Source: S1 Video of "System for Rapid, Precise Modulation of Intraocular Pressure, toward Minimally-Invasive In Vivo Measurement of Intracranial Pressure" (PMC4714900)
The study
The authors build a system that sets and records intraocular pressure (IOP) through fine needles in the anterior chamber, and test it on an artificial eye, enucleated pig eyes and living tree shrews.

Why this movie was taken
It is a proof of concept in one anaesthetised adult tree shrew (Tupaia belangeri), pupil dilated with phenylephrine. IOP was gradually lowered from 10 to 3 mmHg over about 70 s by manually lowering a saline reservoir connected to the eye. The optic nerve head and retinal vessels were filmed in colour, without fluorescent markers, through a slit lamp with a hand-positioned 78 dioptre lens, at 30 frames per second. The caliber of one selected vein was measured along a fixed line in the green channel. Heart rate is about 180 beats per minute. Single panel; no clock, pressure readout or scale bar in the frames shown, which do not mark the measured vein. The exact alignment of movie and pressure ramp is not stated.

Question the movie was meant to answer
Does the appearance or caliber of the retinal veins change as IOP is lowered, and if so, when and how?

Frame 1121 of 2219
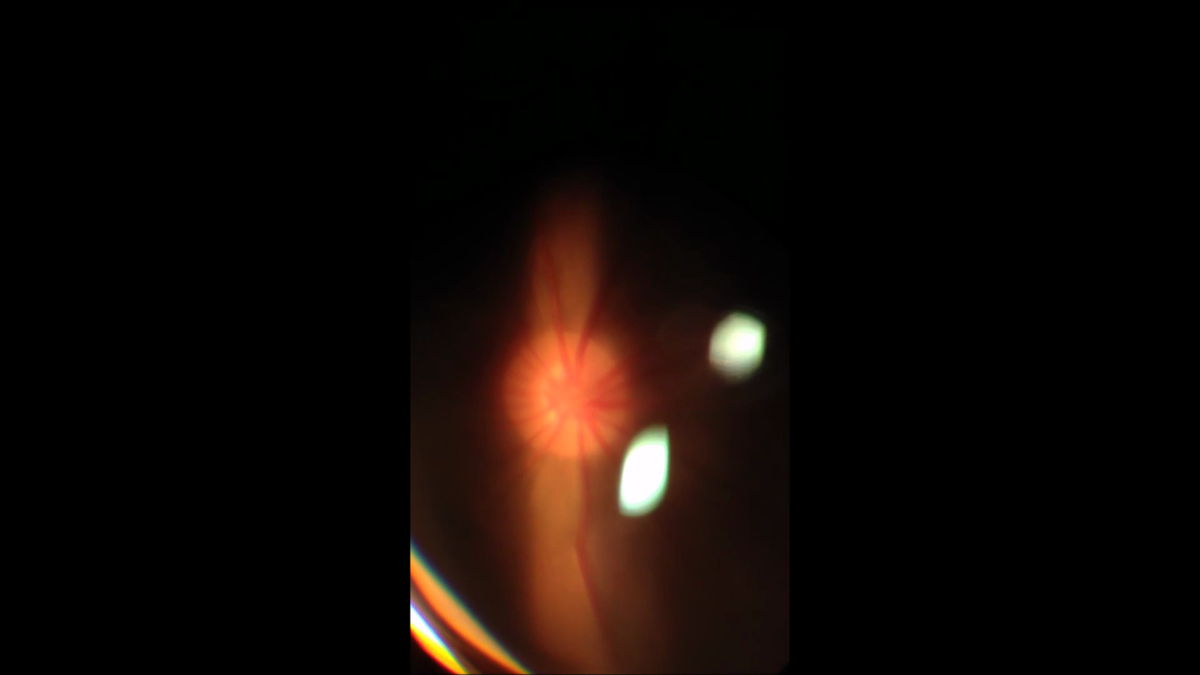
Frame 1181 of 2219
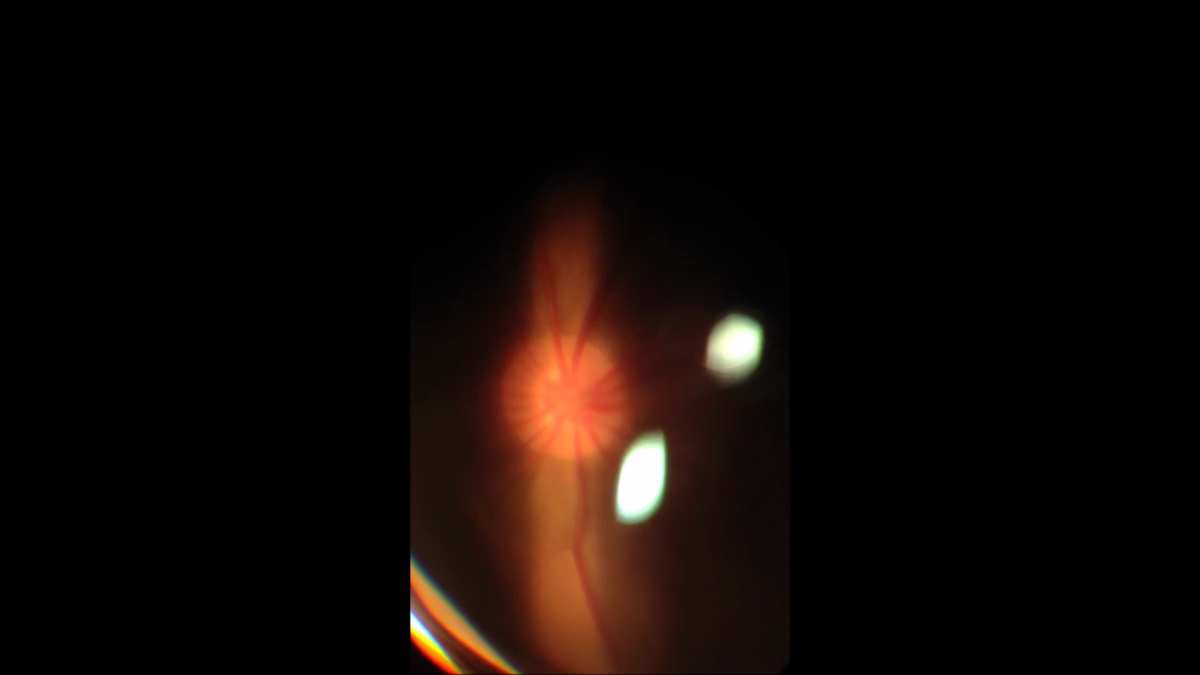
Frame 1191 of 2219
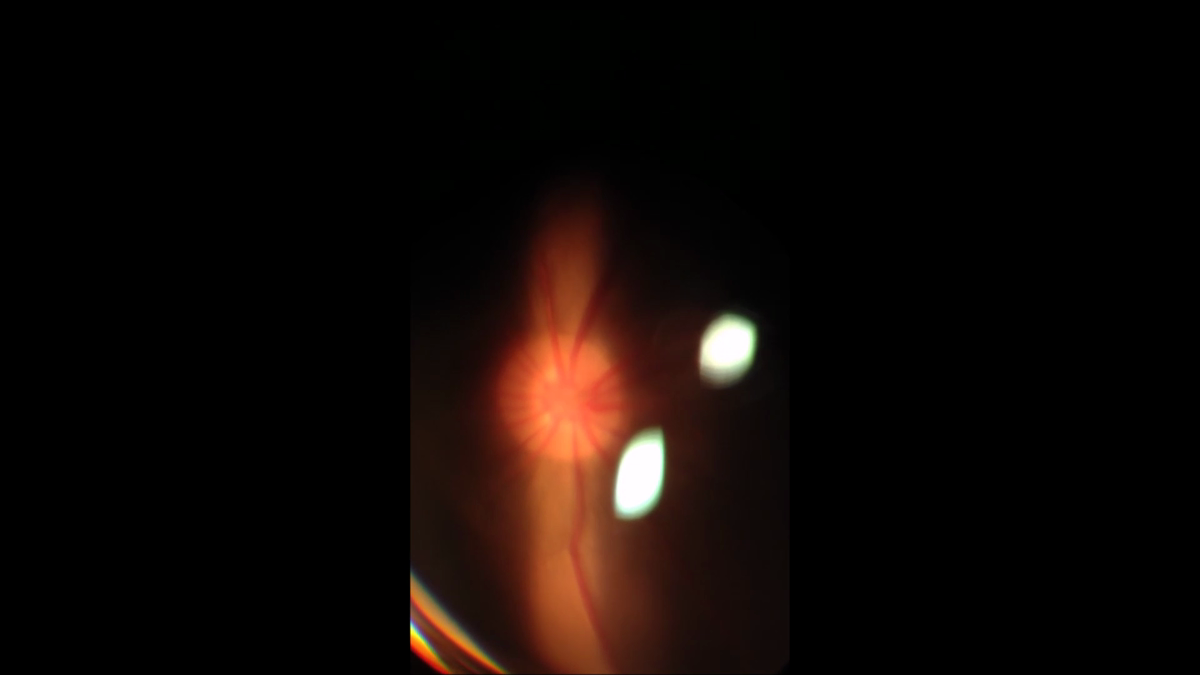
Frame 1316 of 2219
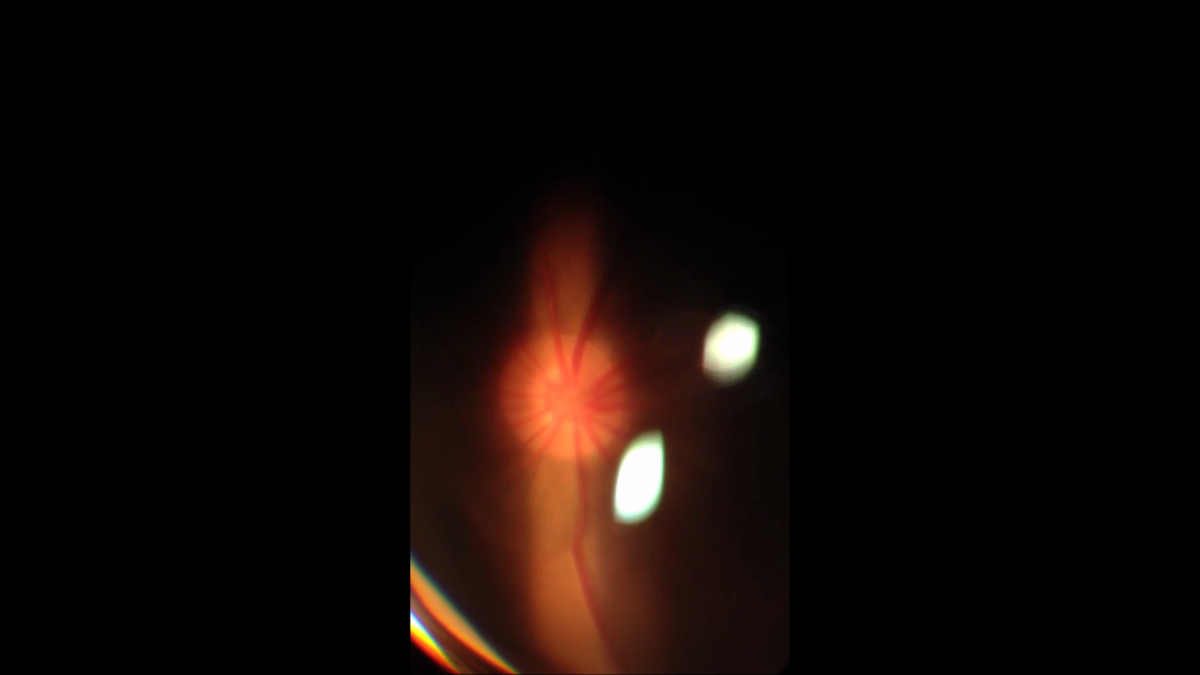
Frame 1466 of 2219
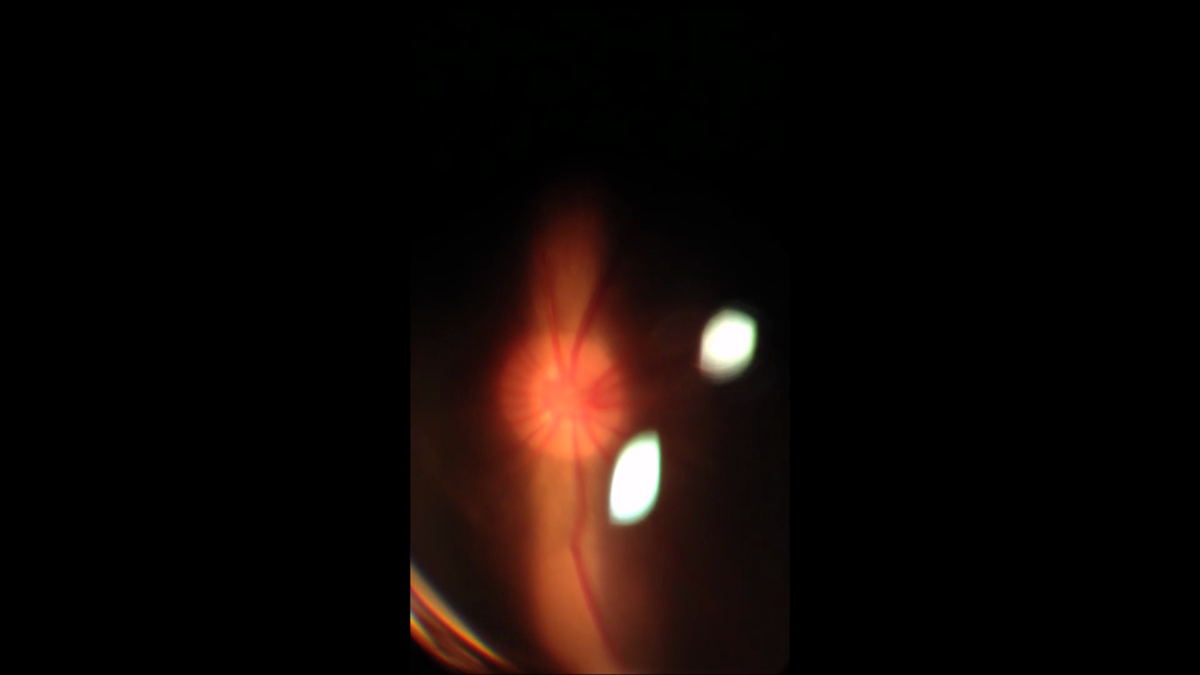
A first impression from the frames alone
Responding and steady vessels alternate round the disc. Seen: many fine vessels radiate like spokes. During filling several go from faint to dark while those between them scarcely change. Focus and light are shared locally, so they explain this poorly. Inference: veins and arteries are interleaved, and lowering IOP separates them without dye because only the low-pressure, thin-walled class unfolds. Many small veins responding in nearly the same period also suggests a common downstream pressure rather than independent local changes.

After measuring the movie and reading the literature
Every other optic-disc vessel fills as pressure falls
As the pressure in one tree shrew's eye was lowered, seven of sixteen fine vessels on its optic disc became clearly darker, never two neighbours together, which suggests, without proving it, that they are veins lying between arteries.

What is missing comes first: nothing in this movie identifies arteries and veins decisively. Pulsation could not be read, and colour did not separate the classes over all sixteen spokes (p = 0.13). There is one eye, one ramp and no other movie.

What is seen is nevertheless clear. I registered all kept frames, unwrapped the disc and measured the darkness of each of sixteen spokes against the gaps beside it. After the pressure drop seven are 1.55 to 4 times deeper, and nine are 0.48 to 1.12 times. None of the seven adjoins another. The neighbour correlation is -0.70 (permutation p = 0.0016), whereas 21 comparisons among pre-drop windows never fall below -0.29. Smooth gradients of light or focus explain at most 12 per cent.

The recheck narrows this. The alternation is not there when filling begins (-0.08, frames 1241-1320) and is weak averaged over the reader's whole window (-0.40, p = 0.09); it is established by frames 1490-1526 and persists. During the transition several supposedly steady spokes also darken, the most by 1.55 times, then fade; some focus or pressure effect common to all is likely. The final correlation weakens to -0.25 without spoke 15. Three adjacent spokes do not respond. All seven first pass half-rise within 2.3 s, but five fall back, and lasting opening spreads over 11 s.

The gain lies on the disc in seven of seven and is absent at 76-86 pixels in all seven; two still gain just beyond the rim, and three do not gain in the innermost ring. This fits soft veins filling near their outlet when external pressure falls. Because one of the seven is the authors' vein, I infer that the seven are veins and most of the others arteries. The reader's common downstream pressure is not shown, since IOP is itself shared by all.

The fading spokes may be narrowing arteries, or only spokes overlapped by wider neighbours; one fit supports real fading, another, unstable, shows no alternation.

The source paper measures one vein and shows the other darkened spokes unmarked in Fig 6C. That veins yield to IOP before arteries is established, and exit-weighted collapse too. What remains new is the interleaved count in this disc. Dattilo 2019 could not be opened. Angiography of the same disc with IOP lowered and raised would settle it.

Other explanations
1. Focus or lens movement (0.05 as the whole cause; a likely contributor to the transient). For: hand-held lens; 262, 110, 338 and 148 also rose x1.27-1.55 in 1200-1640 and fell back; cross-class correlation 0.32. Against: lasting change has opposite sign in neighbours; Fourier order 1-3 explains R2 at most 0.12; the focus excursion near frame 340 lowers nearly all spokes (0.26-1.00).
2. Illumination drift or glare (0.05). For: the right disc darkens and the glint approaches it, where 357 and 40 lie. Against: 126, 165 and 228 lie on the left, where brightness scarcely changes.
3. Responders and non-responders differ in depth, size or site of exit, not in artery/vein class (0.15). For: class never tested decisively. Against: the authors' vein is a responder.
4. Fading of intervening spokes: overlap of widening neighbours, glare, or arterial narrowing (open). A joint linear fit keeps brightening at 15, 56, 148 and 214 (+0.05 to +0.12; responder mean -0.13), but a free-width fit was unstable and gave no alternation (neighbour r -0.27, -0.01, +0.07).

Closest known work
Nearest: PMC4714900 (source, opened), same movie, one vein with its threshold, other spokes visible in Fig 6C.
PMC9239478 (opened in passages): veins collapse at lower IOP than thicker-walled arteries; human, pulse analysis.
PMC7205214 (opened in passages): human disc arteries and veins mapped separately under induced IOP; Starling-resistor behaviour, strongest near the exit.
PMC8558235 (review, opened in passages): vein appearance set by IOP and downstream pressure.
What is left as new: a count in one tree shrew disc, 7 of 16 spokes responding with none adjacent, and their shared timing.
PMC6698406 (Dattilo 2019, tree shrew venous pulsations): tried, not in the open collection; it may already hold this. PMC12710786, PMC4314073, PMC4732770: search openings only.

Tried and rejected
Cardiac pulsation as a vein marker: too noisy at the kept 7.5 frames per second. Colour as a marker: not significant over all spokes, red saturated. Free Gaussian decomposition: amplitudes and widths hit bounds, no alternation, counted against. Arterial constriction: not separable from overlap. Order of opening: lags within two kept frames, no order claimed. Dropped after the recheck: 'open within 2.3 s' as a lasting event, since 5 of 7 fell back below half; 'inner-disc only', since 3 of 7 show no gain in the innermost ring.

